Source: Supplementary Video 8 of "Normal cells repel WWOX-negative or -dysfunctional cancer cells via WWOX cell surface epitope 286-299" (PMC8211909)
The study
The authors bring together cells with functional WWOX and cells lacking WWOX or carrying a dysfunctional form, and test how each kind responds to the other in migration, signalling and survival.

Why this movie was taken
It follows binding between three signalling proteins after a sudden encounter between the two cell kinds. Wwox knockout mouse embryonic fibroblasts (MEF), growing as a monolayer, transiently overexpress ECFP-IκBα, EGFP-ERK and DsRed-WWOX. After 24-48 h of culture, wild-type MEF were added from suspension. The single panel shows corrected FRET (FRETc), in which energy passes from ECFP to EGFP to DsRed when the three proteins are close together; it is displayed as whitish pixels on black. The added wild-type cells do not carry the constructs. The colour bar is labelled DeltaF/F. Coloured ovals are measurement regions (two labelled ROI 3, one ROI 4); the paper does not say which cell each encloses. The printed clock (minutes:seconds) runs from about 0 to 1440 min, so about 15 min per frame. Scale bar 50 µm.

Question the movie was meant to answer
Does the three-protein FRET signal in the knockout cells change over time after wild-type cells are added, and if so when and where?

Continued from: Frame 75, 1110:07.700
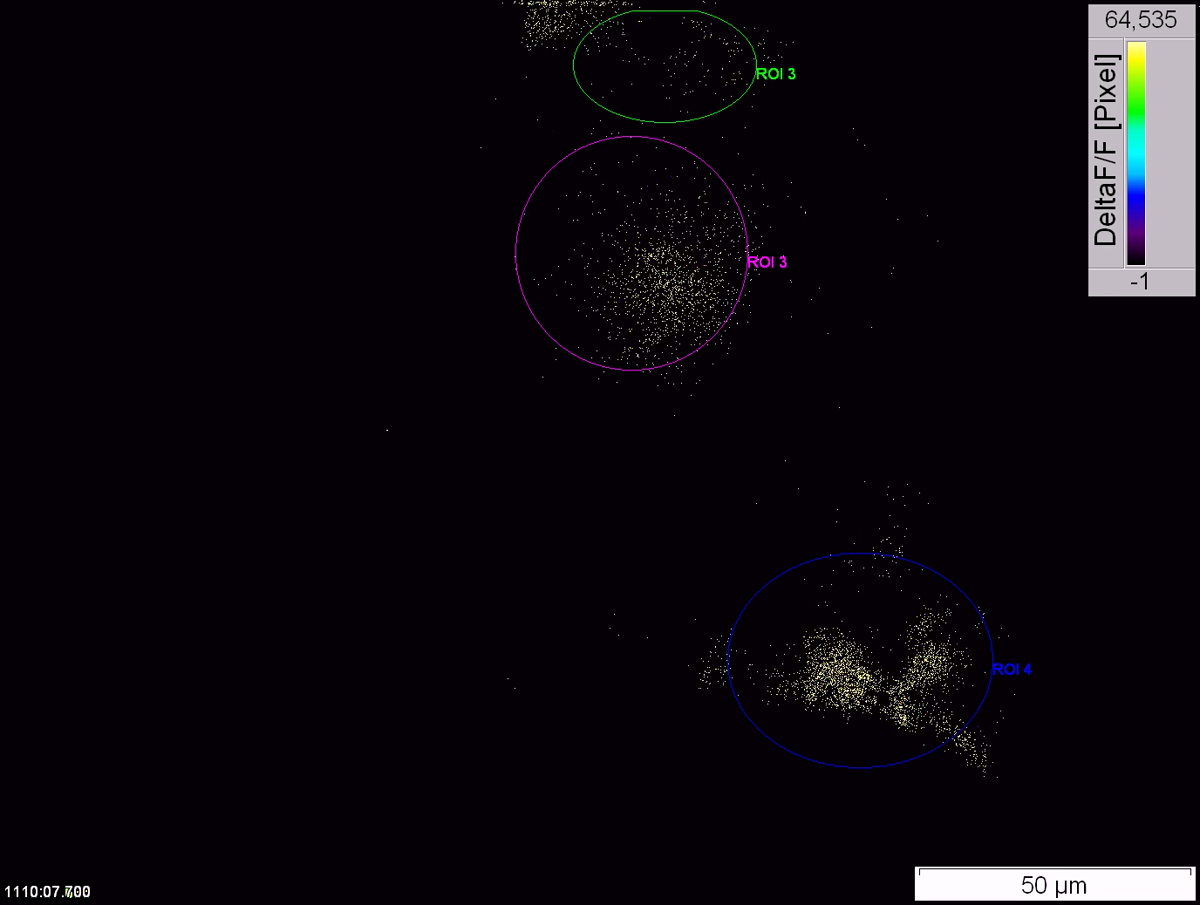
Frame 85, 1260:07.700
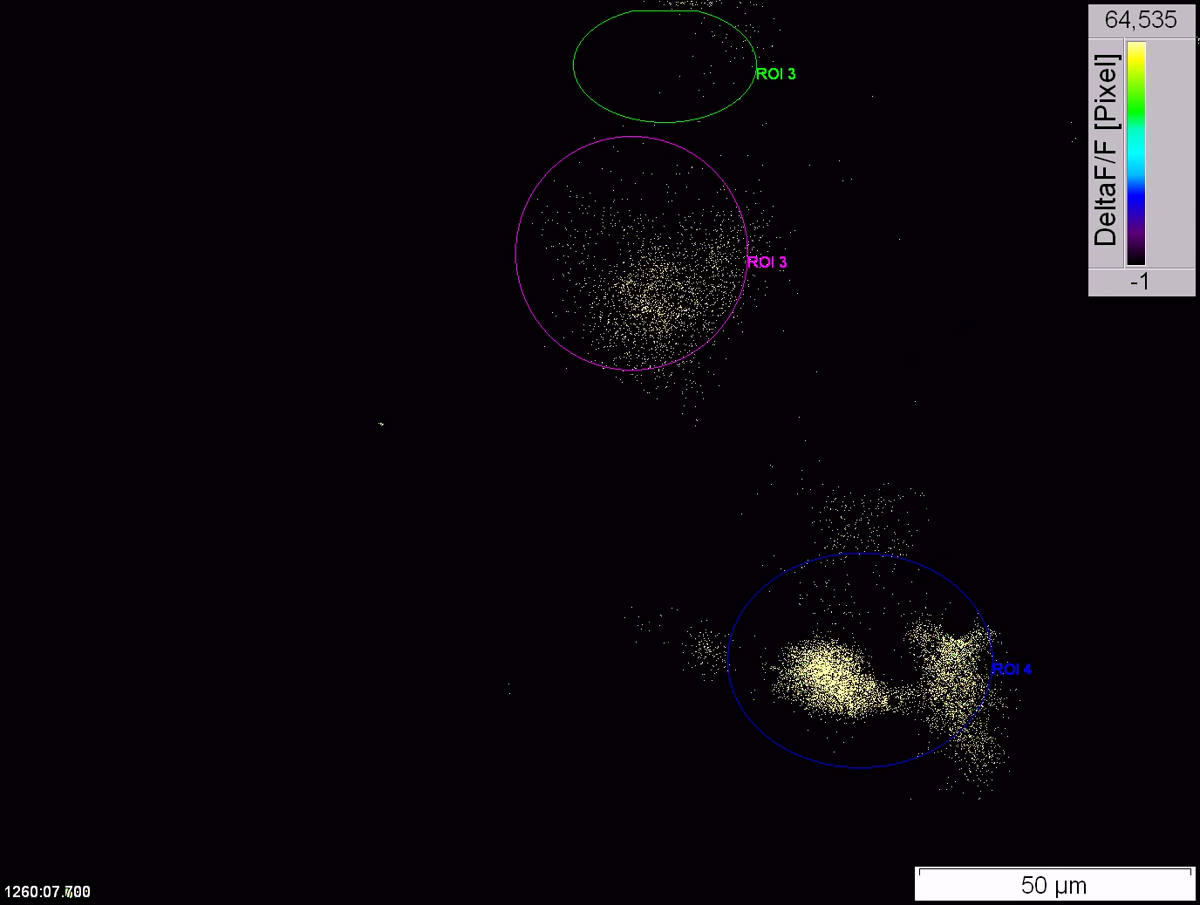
The two ROI 4 cells have changed rank: IκBα-ERK-WWOX proximity is now strongest in the left-hand one. It leads in every frame of this interval, through the shared dip at 1185 minutes, and becomes very dense by 1260, while the right-hand cell thins until 1215 and recovers late. A lead lasting 150 minutes is hard to blame on brief flicker. Transmitted light (Video 9) shows the left-hand cell as a compact, granular body with its earlier nucleus-like outline no longer distinct, so thicker, condensed cytoplasm could explain part of the rise, with more complex assembly possible. Its neighbour remains rounded and blebbed.

The joining strip is sparse, but granular material still bridges the two cells, so their contact has probably not been lost. The forked upper edge of the right-hand cell is signal on either side of its refractile particle. Signal beyond the upper border of ROI 4 grows from 1215 minutes; it lies in the fan-shaped flat cell, a further cell with weak FRETc.

The patch beside the smaller ROI 3 fades by 1140 minutes as the cells there shift beyond the field edge. The larger ROI 3 regains its broad domain, which now spills past its lower border.

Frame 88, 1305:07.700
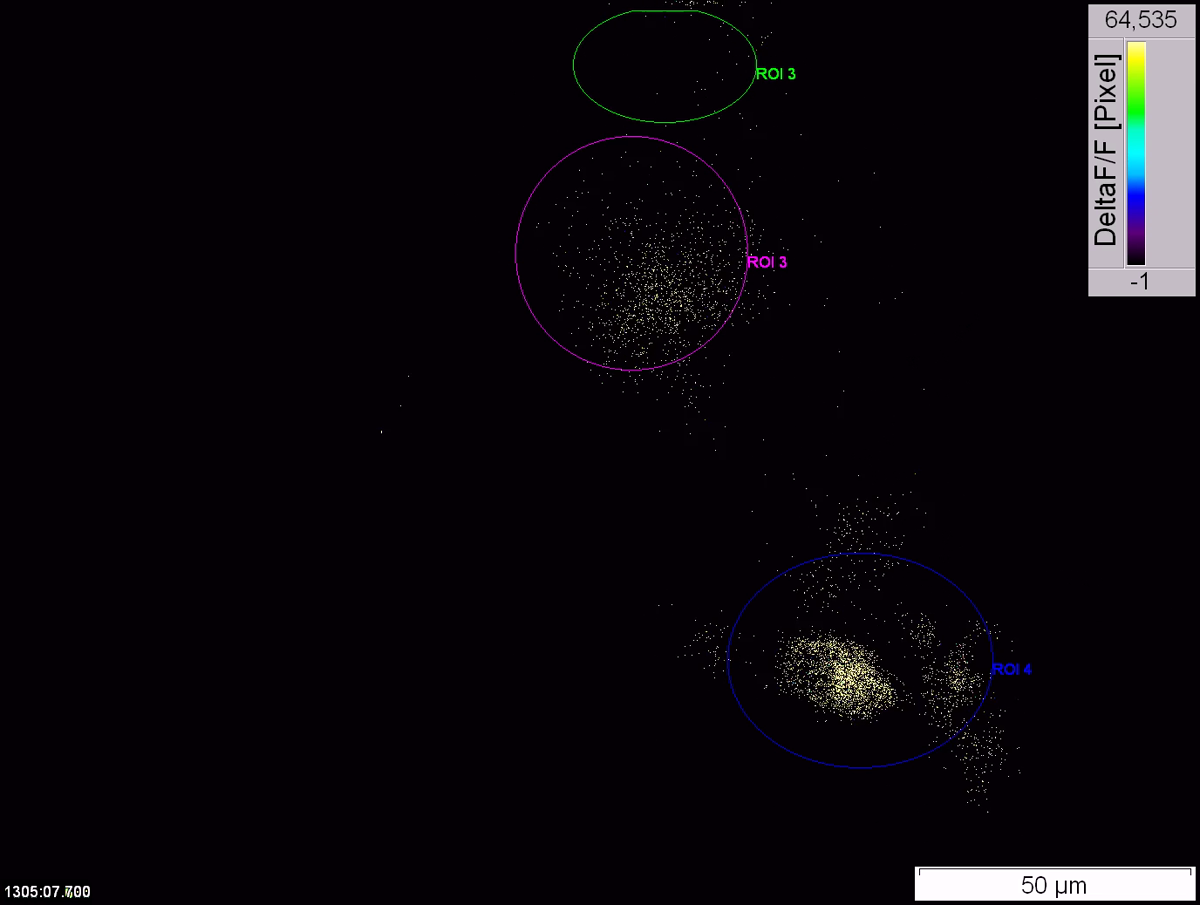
The left-hand ROI 4 cell extends its lead in IκBα-ERK-WWOX proximity through further flicker. FRETc dips at 1275 minutes, rebounds at 1290 and dips again by 1305, while transmitted light (Video 9) shows no loss of focus, so detection is the likely cause. At 1305 this cell holds nearly four times the signal of its right-hand neighbour, and its complexes are densest on the side facing it, perhaps where the cytoplasm is thickest; one frame cannot establish redistribution.

The strip of FRETc joining the two cells becomes very sparse, but this is not evidence that they part. In transmitted light granular material still bridges them at 1275-1305 minutes, so the contact remains while its complexes are too few, or the bridge too thin, to be detected.

The right-hand cell loses more than half its signal in the last step. Sparse signal above ROI 4 persists from 1275 onward within the fan-shaped flat cell, and thin signal between it and the left-hand cell lies over an adjoining flat lamella. The larger ROI 3 keeps its broad domain, thinning by about a third in the last step without a compact zone.

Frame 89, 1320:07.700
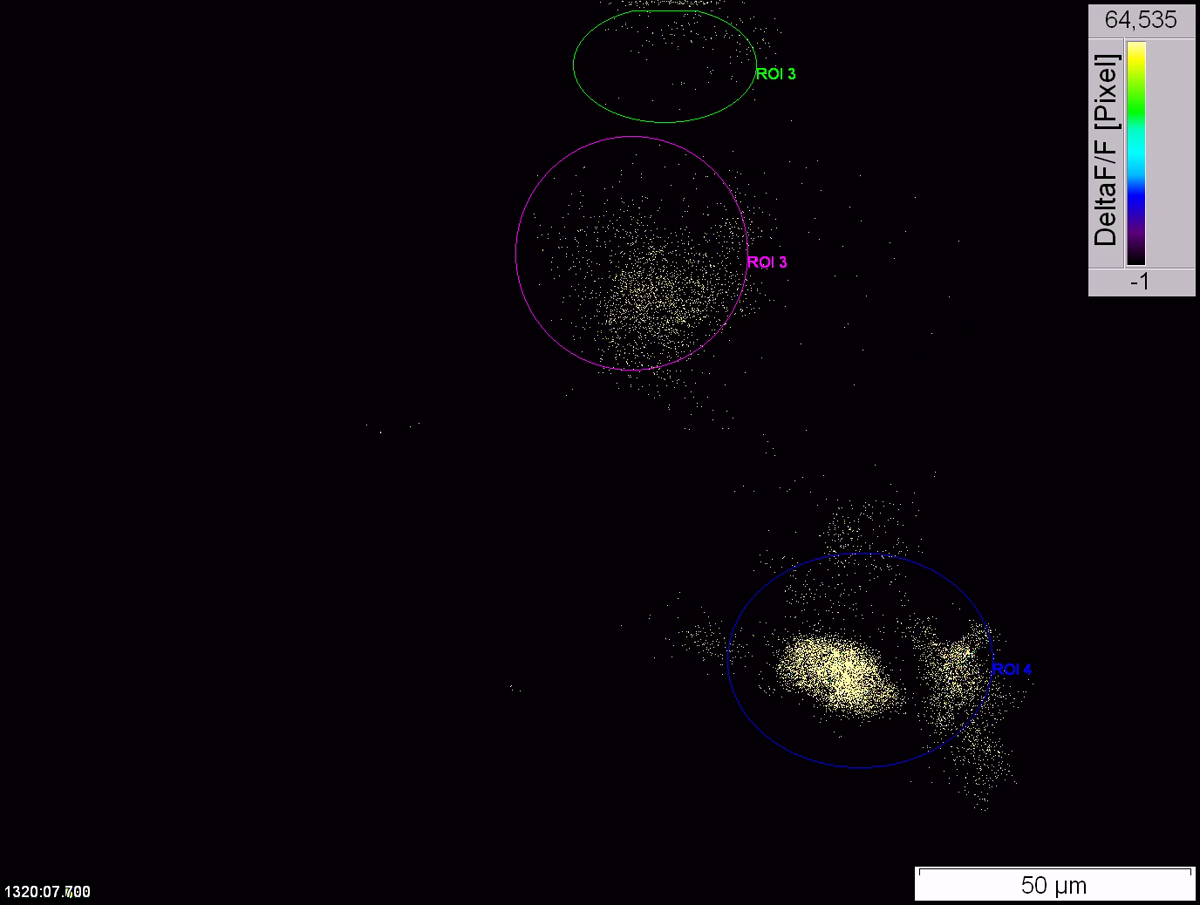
The IκBα-ERK-WWOX complexes probably outlasted this dip as well, since FRETc rises again in every construct-bearing cell and in the same places, which suggests restored detection. In proportion the right-hand ROI 4 cell rises most, more than doubling, while the left-hand cell gains about 70% and becomes almost solidly filled. Its outer half fills back in, so the one-sided concentration at 1305 minutes was mostly lost weak signal, although the side facing its neighbour remains slightly denser, as thicker cytoplasm would produce.

The strip between the two cells also regains some signal as they brighten, as expected if the granular bridge seen in transmitted light (Video 9) persisted. The right-hand cell regains its forked upper edge, which is signal on either side of its refractile particle, and the band below it returns over the third, rounded cell.

A band of weak signal returns along the field edge above the smaller ROI 3, where part of the clump of cells remains. The sparse signal above ROI 4 persists in the fan-shaped flat cell without clearly advancing.

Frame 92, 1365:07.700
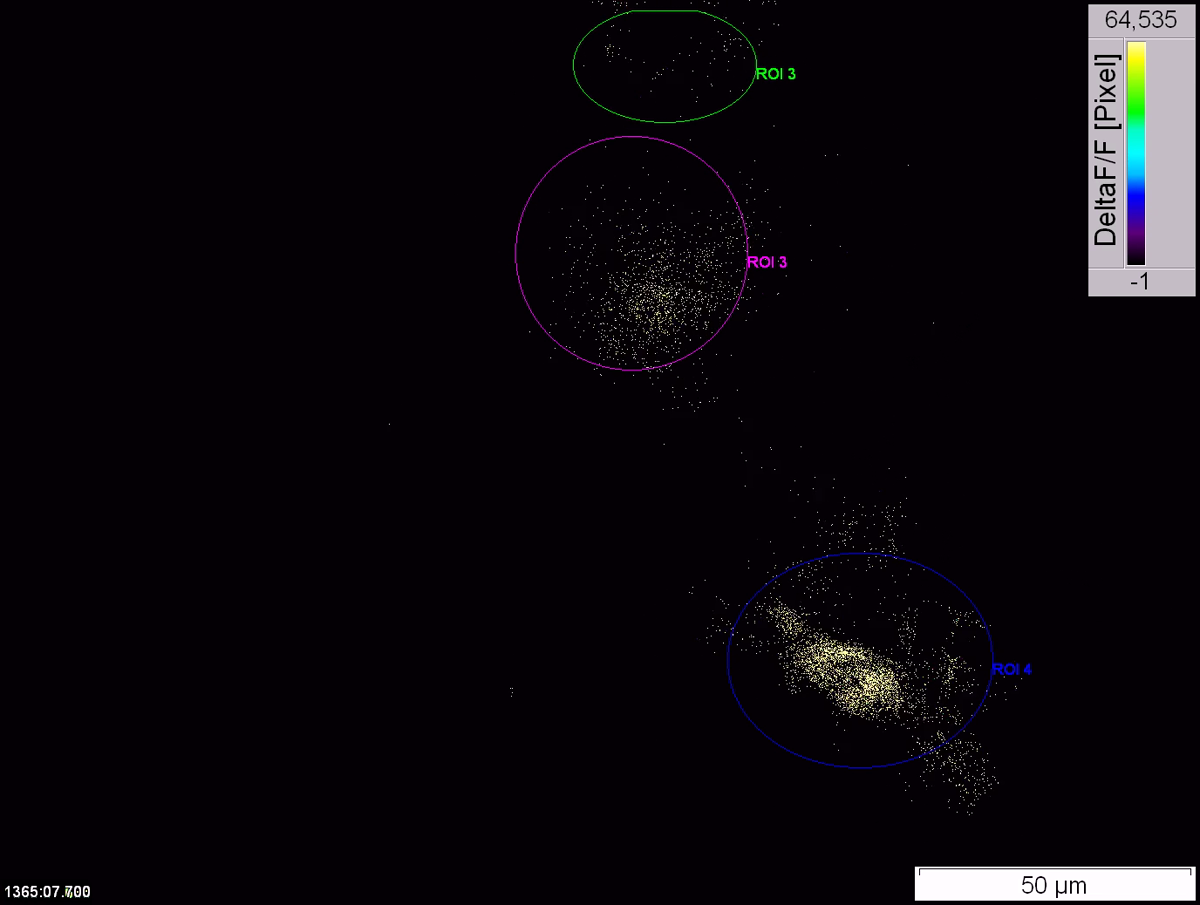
The left-hand ROI 4 cell is being drawn out. It begins to taper at 1350 minutes, and by 1365 a strand about 8 µm long, rich in IκBα-ERK-WWOX complexes, reaches away from the right-hand cell. Transmitted light (Video 9) shows this strand running to a separate neighbour on the left, which over the same 45 minutes changes shape and partly lifts off the dish, while the left-hand cell's dense body edges about 2 µm the other way. A stretched attachment, or trailing tail, between two cells therefore fits better than a freely advancing process. It appears while FRETc is falling elsewhere, so better detection alone is unlikely.

The right-hand cell strengthens at 1335 minutes, then loses about four-fifths of its signal by 1365, whereas the left-hand one loses only a quarter. The band over the third, rounded cell persists. The larger ROI 3 and the border signal also fade, so detection probably contributes, although the heavier loss in the right-hand cell could include weaker association.

Signal in the strip between the two ROI 4 cells returns while both are dimming, so complexes have probably moved back into their bridge as the left-hand body edged closer.

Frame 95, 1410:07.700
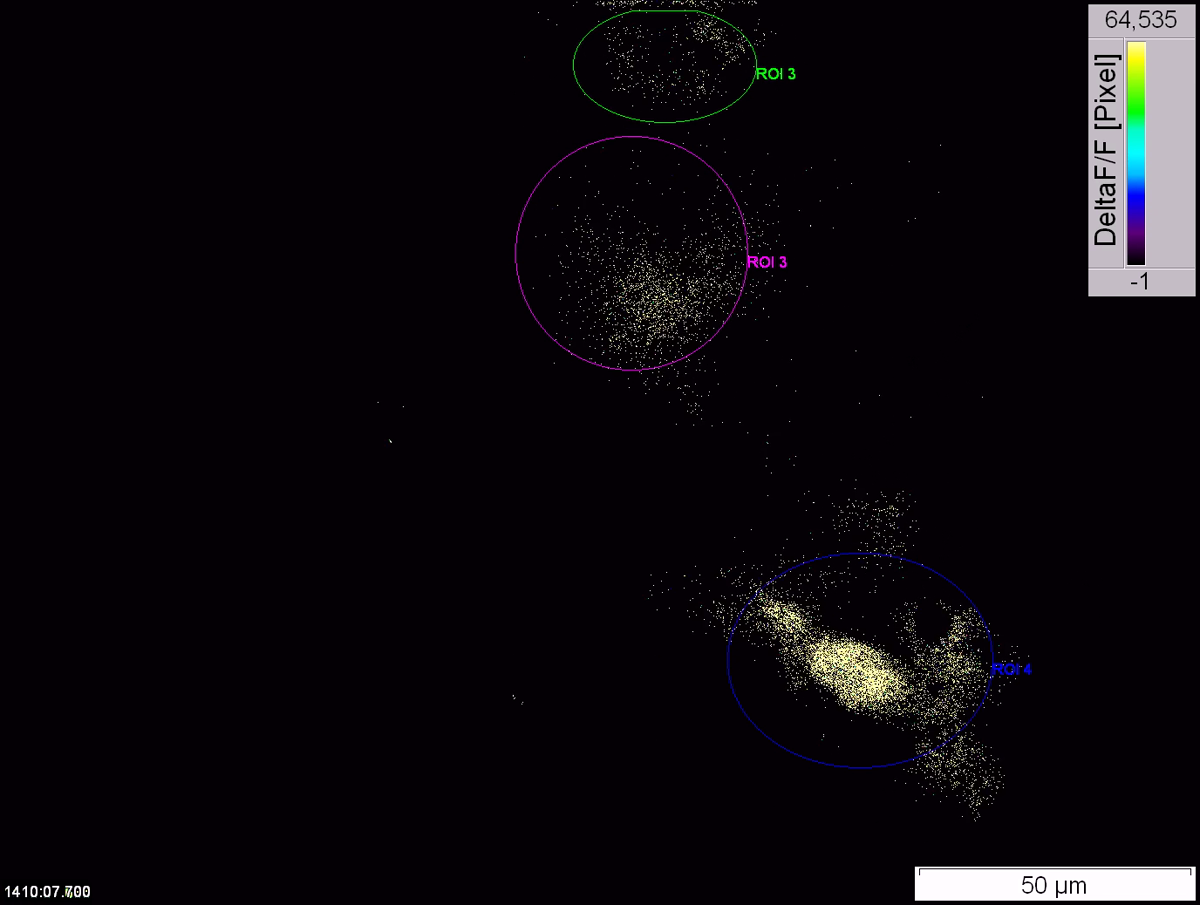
The left-hand ROI 4 cell keeps its strand through another shared dip, at 1380 and 1395 minutes, so this is a real change of shape. By 1410 FRETc rebounds in every cell, probably restored detection, and the strand is thicker. The sparse signal beyond it lies over the separate neighbour to which it is attached in transmitted light (Video 9).

This cell again shows the strongest IκBα-ERK-WWOX proximity. The dip exposes a signal-poor centre a few micrometres wide, which then refills. The dense body is a smooth oval roughly 19 by 10 µm in FRETc, but transmitted light shows granular, contracted cytoplasm across it and no distinct nuclear outline. Complexes packed into a shrunken cell body explain it better than a nucleus. In other work WWOX and ERK accumulate in the nucleus after stimulation (PMC5864757), so a nuclear share cannot be excluded without a marker.

The right-hand cell, almost empty during the dip, recovers about fourfold, so its loss at 1365 minutes was not lasting dissociation. Its forked edge again flanks the refractile particle. The lower band now covers much of the third, rounded cell, which therefore probably carries complexes too. Signal links the two ROI 4 cells, and weak signal returns around the smaller ROI 3.

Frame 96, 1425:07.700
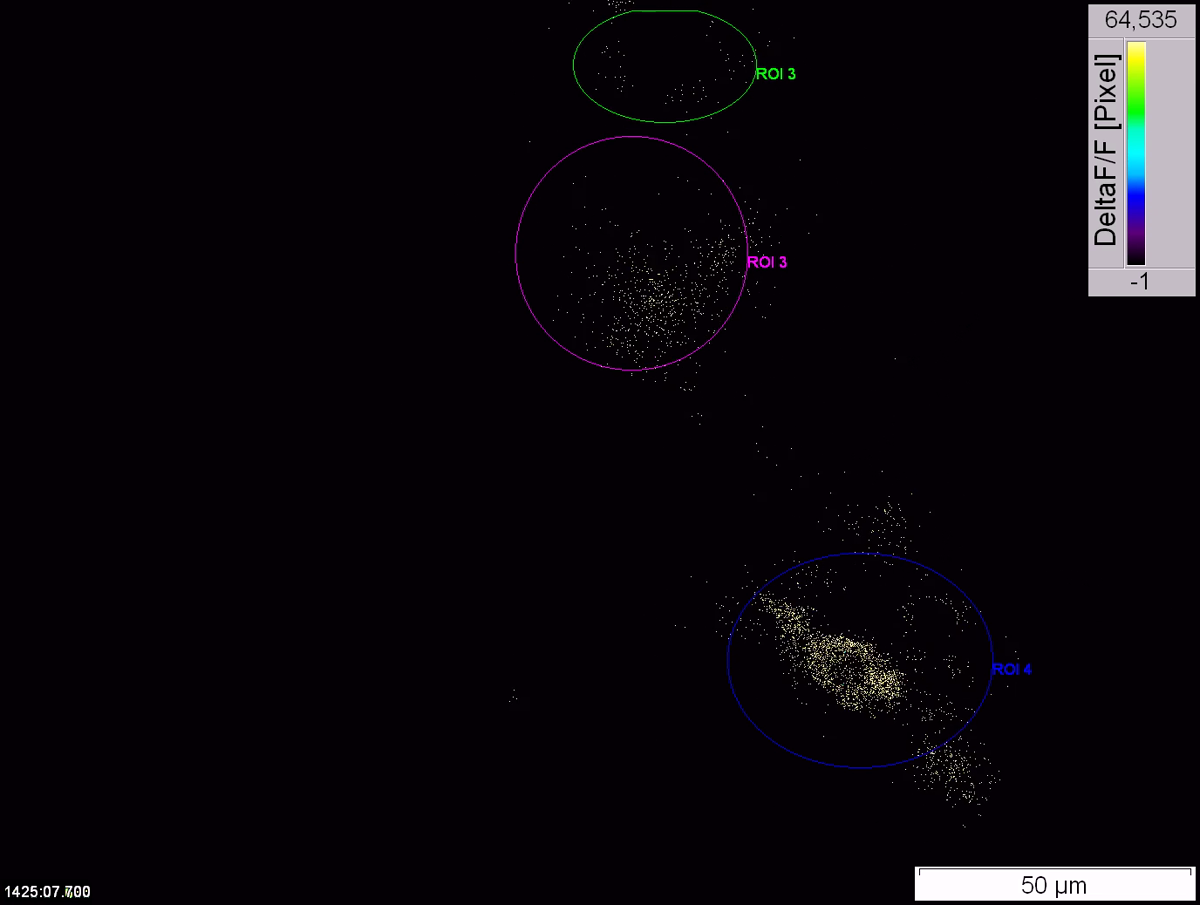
The IκBα-ERK-WWOX complexes probably remain assembled through another shared dip. FRETc falls in every construct-bearing cell within 15 minutes while transmitted light (Video 9) stays in focus, as a detection change would cause, so the 1410-minute peak was not a sustained rise.

The dip again exposes internal structure. The left-hand ROI 4 cell keeps its oval body and strand, but the body becomes a ring around a signal-poor centre about 4 µm wide. Its return suggests a region with fewer complexes. Transmitted light shows only granular cytoplasm there, with no clear nucleus or vacuole to match it, so its identity stays open.

The right-hand cell loses nearly nine-tenths of its signal, against just over half in the left-hand cell, repeating the 1365-minute pattern. Signal over the third, rounded cell below falls less steeply than the right-hand cell's. The faint arc between the tips of the forked edge follows the side of the refractile particle, so the gap is probably that signal-free particle rather than a nucleus. The link between the two cells thins, but the bodies remain adjacent in transmitted light, so contact has probably not been lost.

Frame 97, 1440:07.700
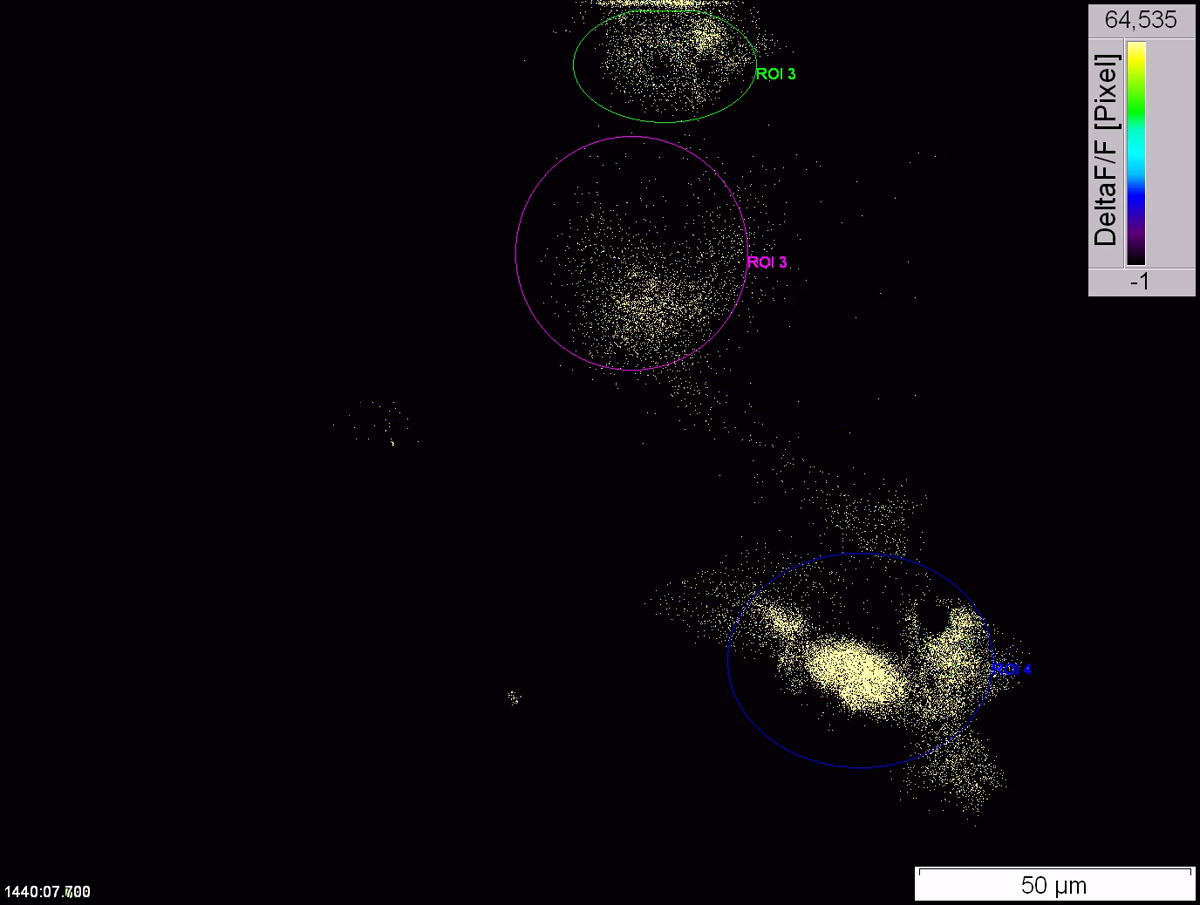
The IκBα-ERK-WWOX complexes probably persisted to the end: FRETc rebounds within 15 minutes in every construct-bearing cell, again as restored detection would cause. The left-hand ROI 4 cell fills solidly, including its signal-poor centre, so a vacuole there is unlikely. Sparse signal beyond its strand lies over the attached left-hand neighbour. The right-hand cell regains its rounded gap, which holds the refractile particle at its upper edge, and signal below it covers the third, rounded cell. The three cells are in contact in transmitted light (Video 9). The sparse trail between the larger ROI 3 and ROI 4 follows the fan-shaped flat cell, whose tip meets the spread cell in the larger ROI 3. A rounded, blebbed mass at the field edge makes the smaller ROI 3 bright.

Over 24 hours, proximity rose from a sparse start, most strongly in two contracted, granular cells in ROI 4 and more modestly in the spread cell of the larger ROI 3. In the reciprocal recording (Video 10) FRETc also appears at 45 minutes but never becomes as dense as in ROI 4, which fits a stronger response in knockout cells. No recording without added cells is available, so the encounter cannot be shown to have caused the rise.

